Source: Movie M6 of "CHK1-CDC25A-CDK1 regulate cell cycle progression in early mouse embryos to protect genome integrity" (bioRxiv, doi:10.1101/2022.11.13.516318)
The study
The authors remove maternal Chk1 from mouse oocytes (floxed Chk1, Zp3-Cre; females mated with wild-type males, giving Chk1 mKO embryos), film the embryos alongside Chk1 WT controls, and test what CHK1 does in cell cycle timing and chromosome stability.

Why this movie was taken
It gives example embryos for the authors' scoring of chromosome behaviour in division. Zygotes were microinjected with H2b-mCherry cRNA (magenta, chromosomes) and cultured on a light-sheet microscope (3 µm optical sections, one frame per 10 min). There are four rows, one embryo each, with H2B-mCherry on the left and transmitted light on the right. The label on each row is the authors' category for that embryo; genotype is not printed, and which row is WT or Chk1 mKO is not stated. The clock is h:min:s after hCG injection, about 25:40 to 60:10 (bottom row 10 min later). Scale bar 20 µm (from the matching figure legend).

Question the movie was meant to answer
How do the chromosomes behave in each embryo's divisions over this period, and how do the four embryos compare?

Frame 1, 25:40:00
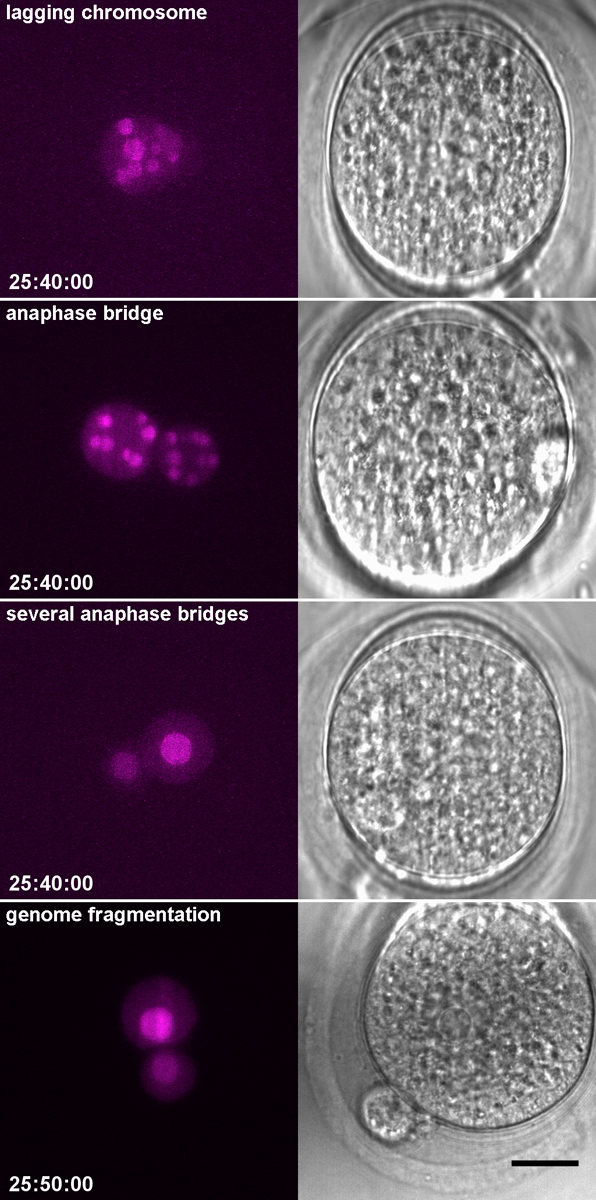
All four embryos are one-cell zygotes in interphase, with the parental genomes still in separate pronuclei. H2B-mCherry, translated from injected cRNA, enters pronuclei and marks chromatin. Paired pronuclei of unequal size are clear in the lower three embryos; the larger is probably paternal, while in the top embryo the two probably overlap along the line of view. No condensed chromosomes or cleavage furrow are visible, and a polar body sits beside the bottom zygote.

Normally both genomes replicate, their chromosomes meet on the first spindle, and sister chromatids separate into two blastomeres; a long two-cell cycle follows, with major genome activation. In somatic cells, CHK1 restrains CDK1 until replication is complete and damage is repaired. Early embryos depend on maternal stores, so the experiment asks whether losing maternal CHK1 alters mitotic timing and allows damaged or incompletely replicated chromosomes to divide.

At about 26 h after hCG, zygotes are usually in late S phase or G2. The upper two embryos carry several bright foci per pronucleus, the lower two one large round body in each. These are probably nucleolar precursor bodies, with H2B in or around them, rather than mitotic chromosomes. Their number differs between embryos, but this does not reveal genotype. The row labels anticipate errors not yet visible.

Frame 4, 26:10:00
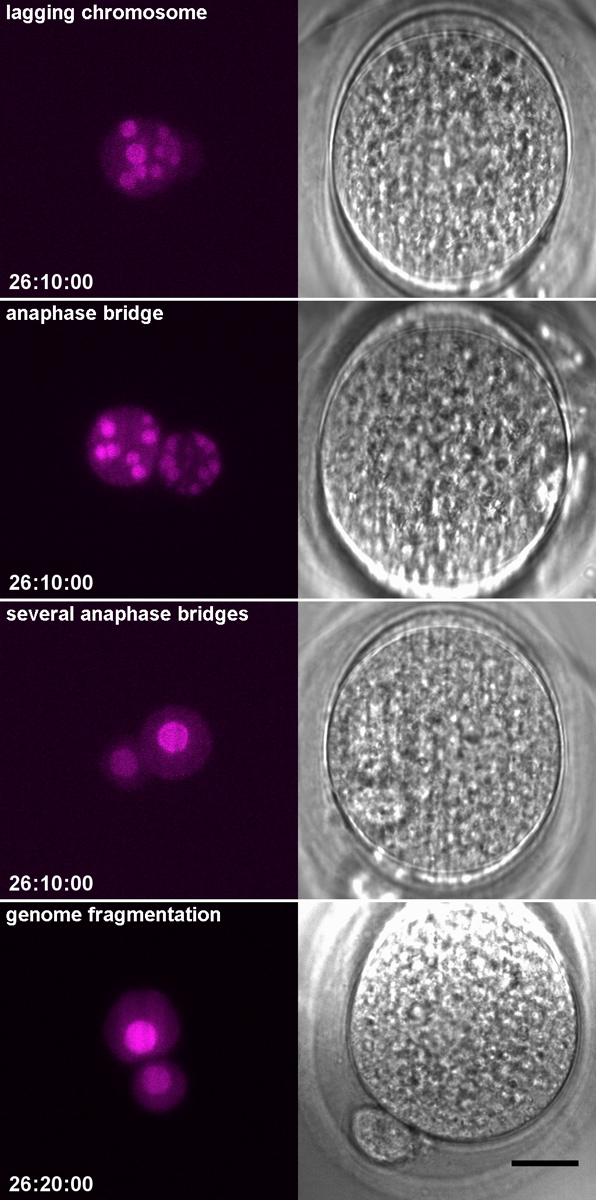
All four zygotes stay in interphase, with their pronuclear envelopes still holding H2B-mCherry in round, sharply bounded compartments. Where both pronuclei can be distinguished, they remain side by side and separate, as expected in mouse, where the parental genomes normally mix only after the envelopes break down.

The bright bodies persist for 30 minutes: several per pronucleus in the upper two embryos, one large one per pronucleus in the lower two. They shift slightly, but none breaks up into threads. This supports reading them as nucleolar precursor bodies, because these disperse as chromosomes condense at mitotic entry.

CDK1–cyclin B activity is therefore probably still below the mitotic threshold, held down in part by inhibitory phosphorylation of CDK1, while replication finishes or G2 proceeds. CHK1 would help maintain that brake by restraining CDC25, but the frames cannot show whether it is doing so here. No embryo has yet entered mitosis ahead of the others.

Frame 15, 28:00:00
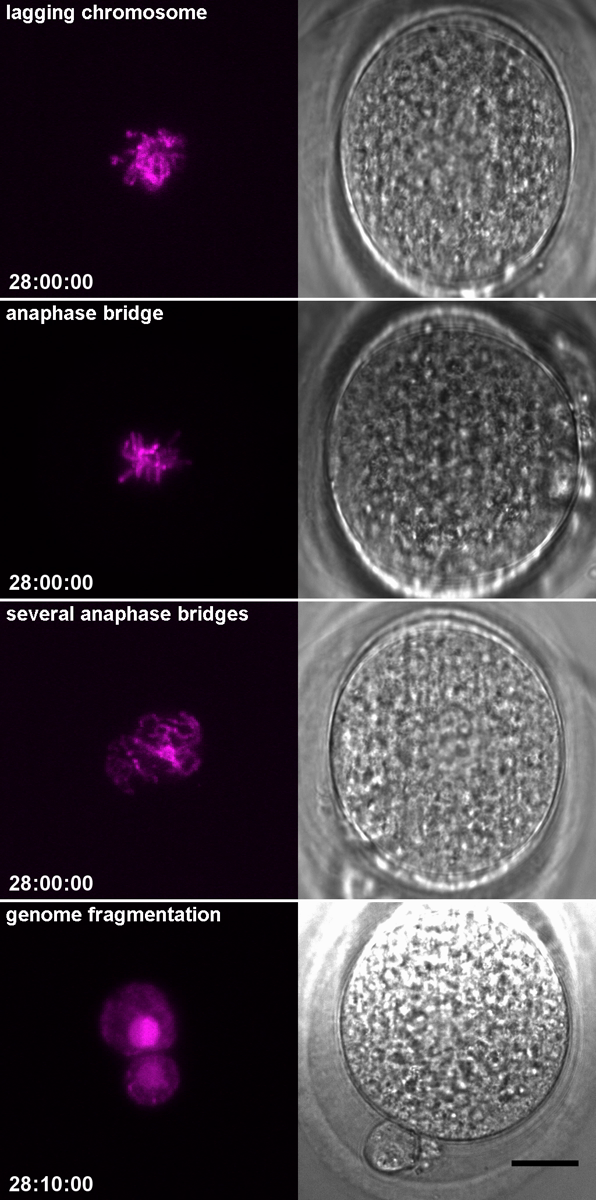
Three zygotes cross the CDK1 threshold and enter first mitosis at different times, while the fourth still holds its chromatin inside two pronuclei. The "anaphase bridge" embryo leads: its nuclear bodies give way to condensing threads at 26:30, and by 26:40 the envelopes have broken down, with unbound H2B-mCherry lost to the cytoplasm. Its genomes first form two adjacent clusters, then gather into one group of distinct chromosomes by 27:20. These clusters are probably the parental sets, brought together by spindle microtubules. It shows no anaphase by 28:00, which is unremarkable because the first mouse mitosis normally lasts 90–120 minutes [PMC5575289].

The "lagging chromosome" embryo condenses at 27:40 and has free chromosomes by 28:00. The "several anaphase bridges" embryo goes from smooth pronuclei to threads still spread over the pronuclear area in those 20 minutes, so its chromosomes have yet to congress. In the "genome fragmentation" embryo, the smaller pronucleus's bright body has faded, perhaps signalling early prophase. This stagger alone does not identify CHK1 loss.

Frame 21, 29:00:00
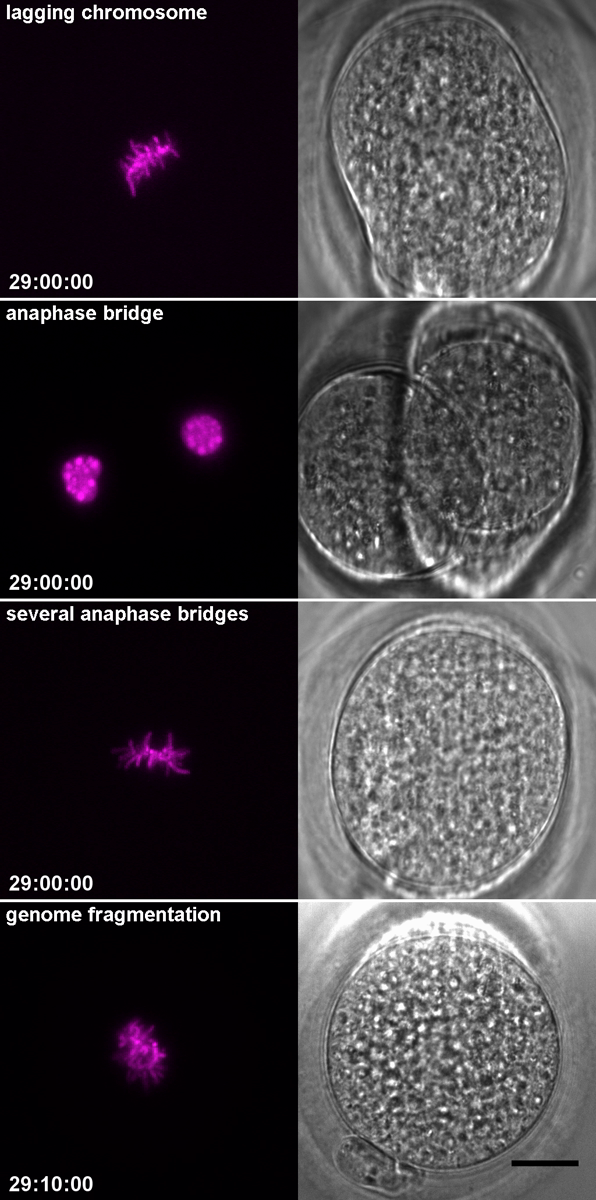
The "anaphase bridge" zygote satisfies its spindle checkpoint and becomes a two-cell embryo. Its sister chromatids begin parting by 28:20, about 100 minutes after envelope breakdown, probably once APC/C activation lets separase cut cohesin. By 28:30 the two sets are well apart and the cell is cleaving; by 29:00 each blastomere has a rounded, reforming nucleus, as expected when CDK1 activity falls. No chromatin thread joins the sets at this 10-minute sampling, so the label probably refers to a later division, although a thin or brief bridge could be missed.

The "lagging chromosome" and "several anaphase bridges" zygotes congress their chromosomes into plates by about 28:40 and hold them there without anaphase. The first also elongates and indents, but its sisters remain together, so this is not yet evidence of cytokinesis.

The "genome fragmentation" zygote condenses its chromatin and loses its envelopes between 28:20 and 28:30, supporting the earlier prophase reading. Its two clusters, probably parental sets, merge by 28:50 but have not formed a clear plate; fragmentation is not visible.

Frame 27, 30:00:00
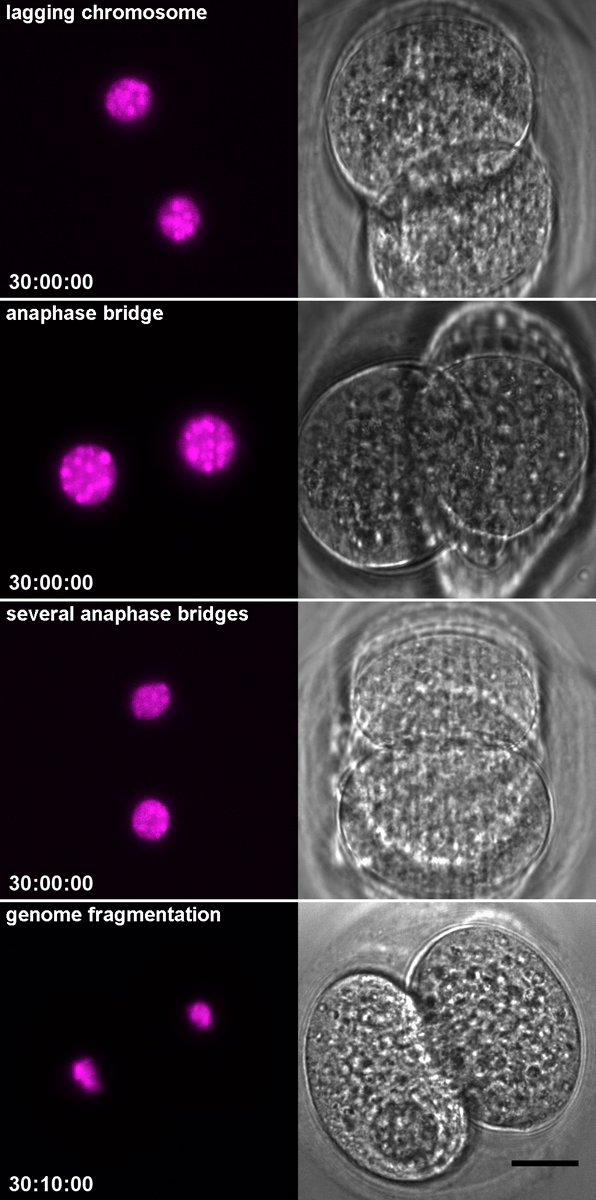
The remaining three zygotes pass the spindle checkpoint and divide, so all four embryos are now two-cell. Sister sets part between 29:10 and 29:20 in "lagging chromosome", by 29:30 in "several anaphase bridges" and by 30:00 in "genome fragmentation", whose chromosomes first tighten into a plate. Each embryo is split by a furrow within about 10–20 minutes, as expected once CDK1 activity falls and the anaphase spindle directs cortical contraction.

Envelope breakdown to anaphase takes roughly 70–110 minutes in every embryo, so they differ mainly in when they entered mitosis. The sets separate without an obvious laggard, persistent bridge or fragment at this sampling, which supports the labels referring to later divisions; a brief or thin defect could be missed.

The daughter nuclei round up by 30:00 in the upper and third embryos, while the last embryo's chromatin is still compact. The earliest divider's nuclei have swollen, probably through decondensation and nuclear import as the second cycle begins.

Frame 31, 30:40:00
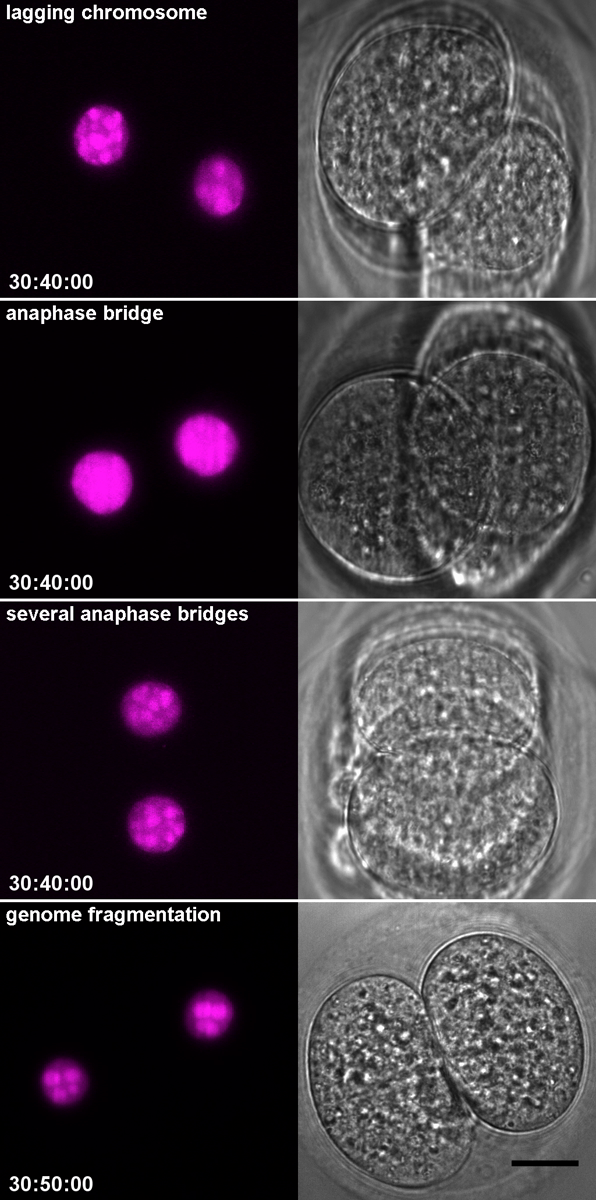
All four embryos have left first mitosis and are rebuilding interphase nuclei in both blastomeres. The "genome fragmentation" embryo is last: its sister sets stay compact and irregular at 30:20, round up by 30:30, and enclose several bright bodies by 30:40. The "lagging chromosome" and "several anaphase bridges" nuclei swell steadily, probably as chromatin decondenses and the new envelopes import protein.

Each nucleus starts with several bright bodies, even in the two embryos whose pronuclei held one large body each. This fits nucleolar precursor bodies reassembling at multiple sites after mitosis, though chromocentres could contribute. In "anaphase bridge", the nuclei brighten until these bodies are hidden, probably through continued H2B-mCherry import; signal saturation means their loss cannot be inferred.

Each blastomere shows one nucleus and no evident micronucleus, so first division left no visible missegregated chromatin. The "lagging chromosome" blastomeres also pivot within the zona as they settle after cleavage. Early two-cell S phase is probably approaching, but H2B does not report replication.

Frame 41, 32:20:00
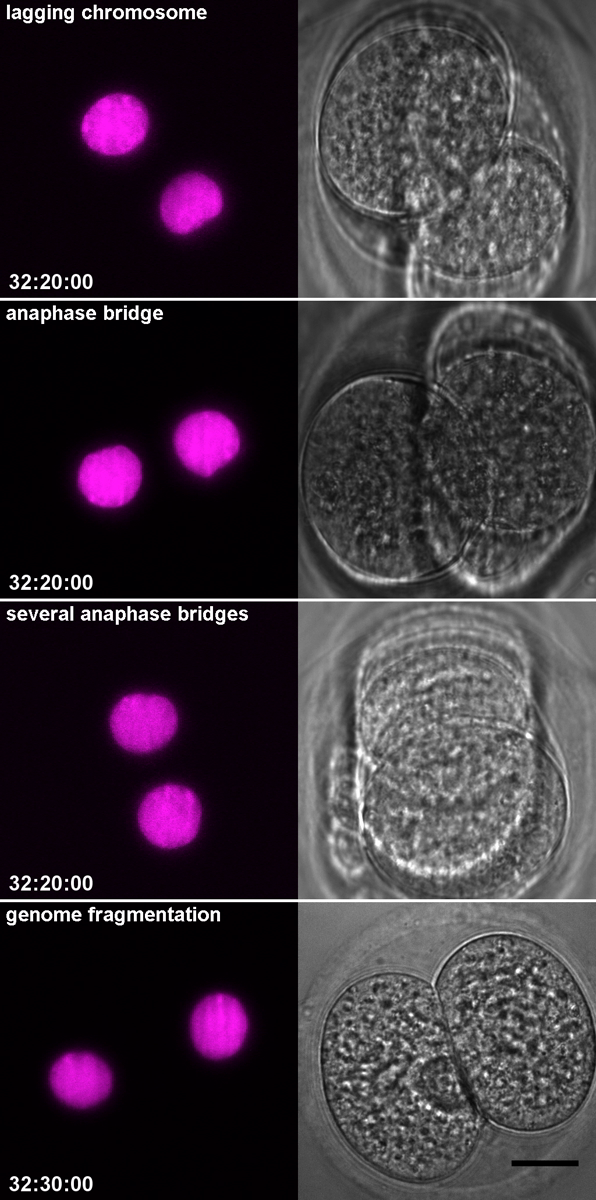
All four embryos stay in the second interphase, and their blastomeres are growing and filling their nuclei. Nuclear width rises from about 12–18 µm to 17–19 µm: most in "genome fragmentation", which divided last, and least in "anaphase bridge", which divided first and had already swollen. This fits continued import and chromatin decondensation, probably as replication begins; no nucleus condenses.

H2B-mCherry also becomes more even. The bright bodies fade by about 31:30 in "several anaphase bridges" and 32:00 in the later-dividing "genome fragmentation" embryo, preserving the stagger from first mitosis. Mouse nucleolar precursor bodies normally persist through the two-cell stage, so H2B probably spreads into the nucleoplasm and chromatin rather than the bodies dissolving.

One "lagging chromosome" nucleus becomes flattened and notched from about 31:50, and the "anaphase bridge" nuclei turn slightly angular. Local envelope deformation by cytoskeleton or crowded cytoplasm could explain this; by itself it is not damage. Every blastomere still shows a single nucleus, without a clear micronucleus.

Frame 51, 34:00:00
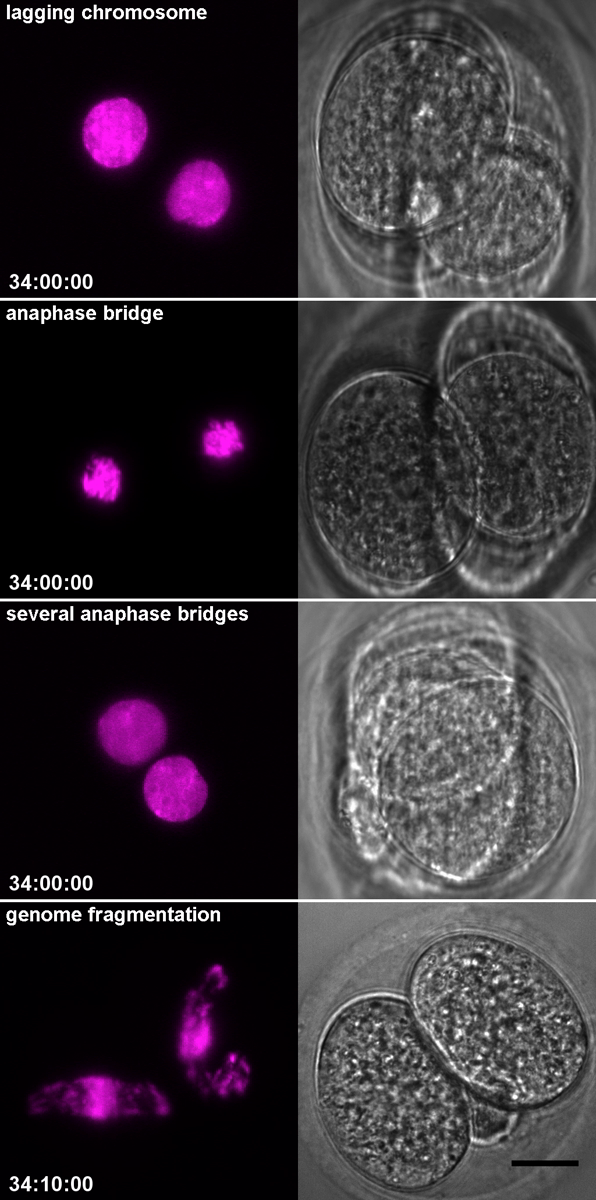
The "genome fragmentation" embryo enters an apparent second mitosis about 3.5 hours after dividing, without first resolving its chromatin into compact chromosomes. On its clock, one nucleus shrinks abruptly from about 20 to 15–16 µm at 33:30, as expected when the envelope opens and unbound H2B escapes, and the other follows by 33:40. The first mass is then drawn out to about 43 µm by 33:50, and by 34:10 both have broken into threads and clumps, with no new furrow. Spindle forces are probably pulling apart incompletely replicated, poorly condensed DNA. An intact nucleus deformed by the cytoskeleton is less likely, because the mass contracts first and then breaks up.

The "anaphase bridge" embryo also re-enters mitosis early, but condenses more normally: threads appear at 33:40, and compact chromosome clusters by 33:50, some 5.5 hours after anaphase. A wild-type embryo filmed in the same study kept two interphase nuclei for almost 25 hours between its first two divisions, whereas a Chk1 mKO embryo re-entered mitosis after little more than five. Both early embryos here have therefore probably escaped the CDK1 brake. CHK1 loss would explain this, though their genotype remains unshown. The other two embryos remain in interphase.

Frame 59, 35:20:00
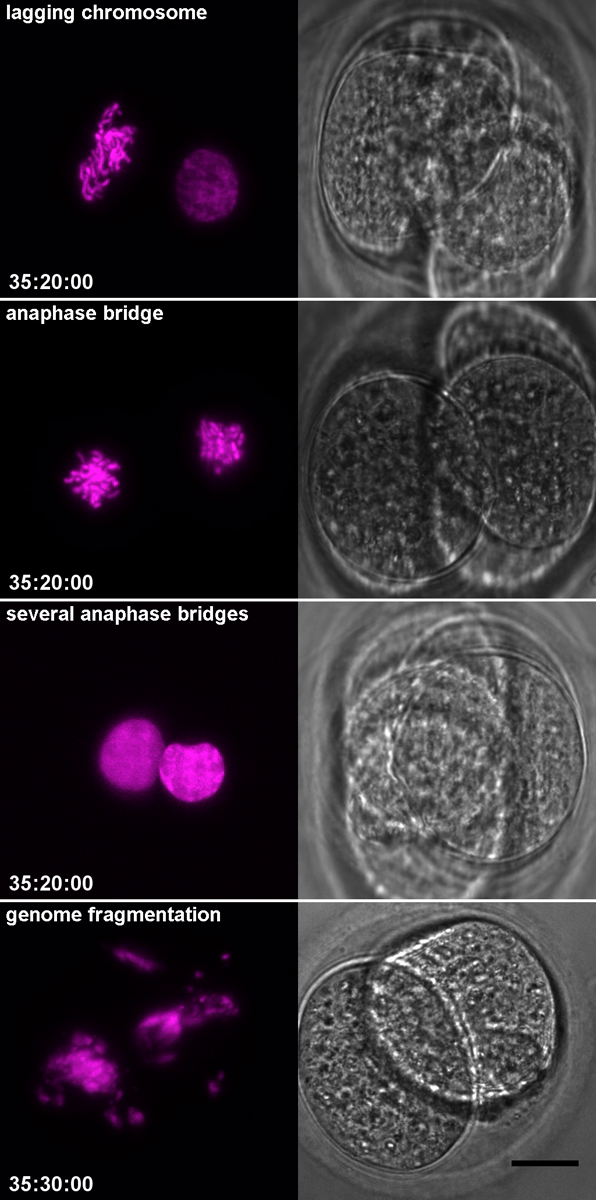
The "genome fragmentation" blastomeres stay in a mitotic-like state but cannot organise their DNA. By 35:00 a rod of chromatin has detached from one main mass, and by 35:30 small pieces lie scattered around both, with no cleavage furrow. This strengthens the reading that microtubules are pulling on DNA that never resolved into chromosomes, probably because replication was unfinished.

The "anaphase bridge" chromosomes loosen from tight clusters into distinct arms by 34:40, then stay in prometaphase-like rosettes for about 40 minutes, probably while the spindle checkpoint awaits stable attachments.

The "lagging chromosome" embryo now also enters mitosis early, about six hours after dividing. One nucleus turns mottled by 34:50 and its chromosomes are free by 35:10; the sister is only faintly mottled at 35:20, perhaps in early prophase. The sisters therefore cross the CDK1 threshold separately.

Only "several anaphase bridges" remains in interphase, and the deepening notch in one nucleus is probably mechanical.

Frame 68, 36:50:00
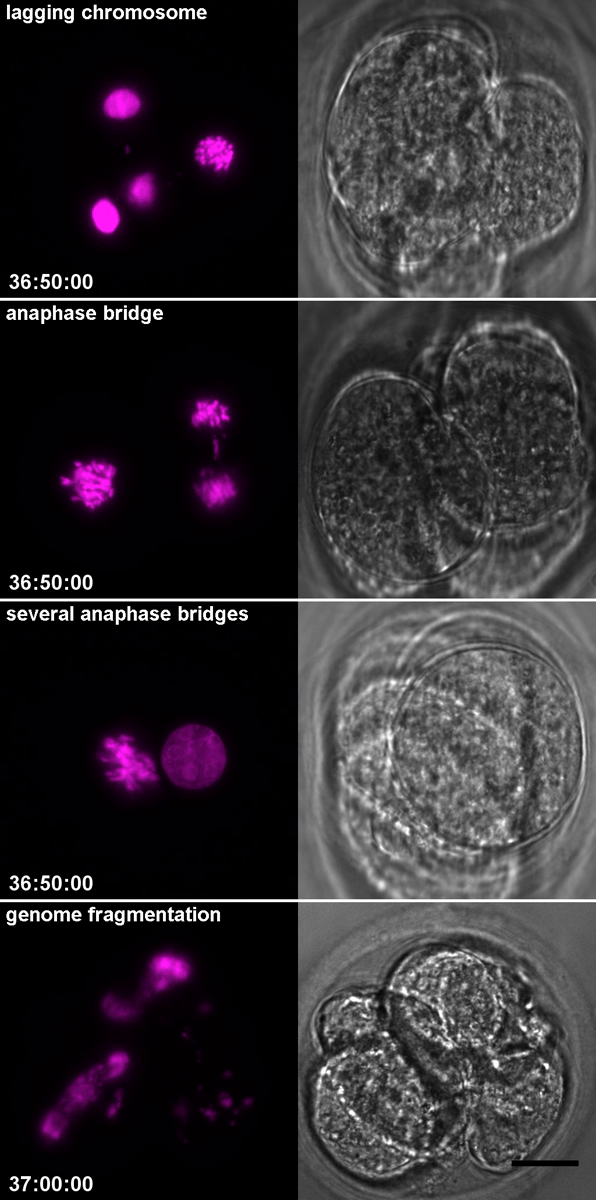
Three embryos now try to segregate the chromatin of their early second mitosis, and the labelled defects appear. In "lagging chromosome", the first blastomere aligns its chromosomes by 36:20 and separates compact sets by 36:30, leaving a small H2B-positive body between them, probably a lagging chromosome or fragment. Its sister blastomere parts its sets by 36:50, with fainter specks in the gap, so both divisions may have left chromatin behind.

One "anaphase bridge" blastomere enters anaphase by 36:40, nearly three hours after its chromosomes were freed, whereas the second mouse mitosis normally takes 60–80 minutes [PMC5575289]. The checkpoint was probably held by chromosomes that could not attach stably. Chromatin still spans the gap at 36:50, probably under-replicated or entangled DNA that resists spindle pulling. Its sister has not separated.

"Genome fragmentation" cleaves with unresolved DNA: both main masses stretch into dumbbells by 37:00 as furrows divide the cytoplasm unevenly, stranding scattered pieces. The cell cycle has probably exited mitosis without ensuring intact segregation.

"Several anaphase bridges" also enters mitosis early, about seven hours after its first anaphase: one nucleus condenses by 36:20, with chromosomes free by 36:30. The other stays in interphase and loses its notch, supporting reversible mechanical deformation.

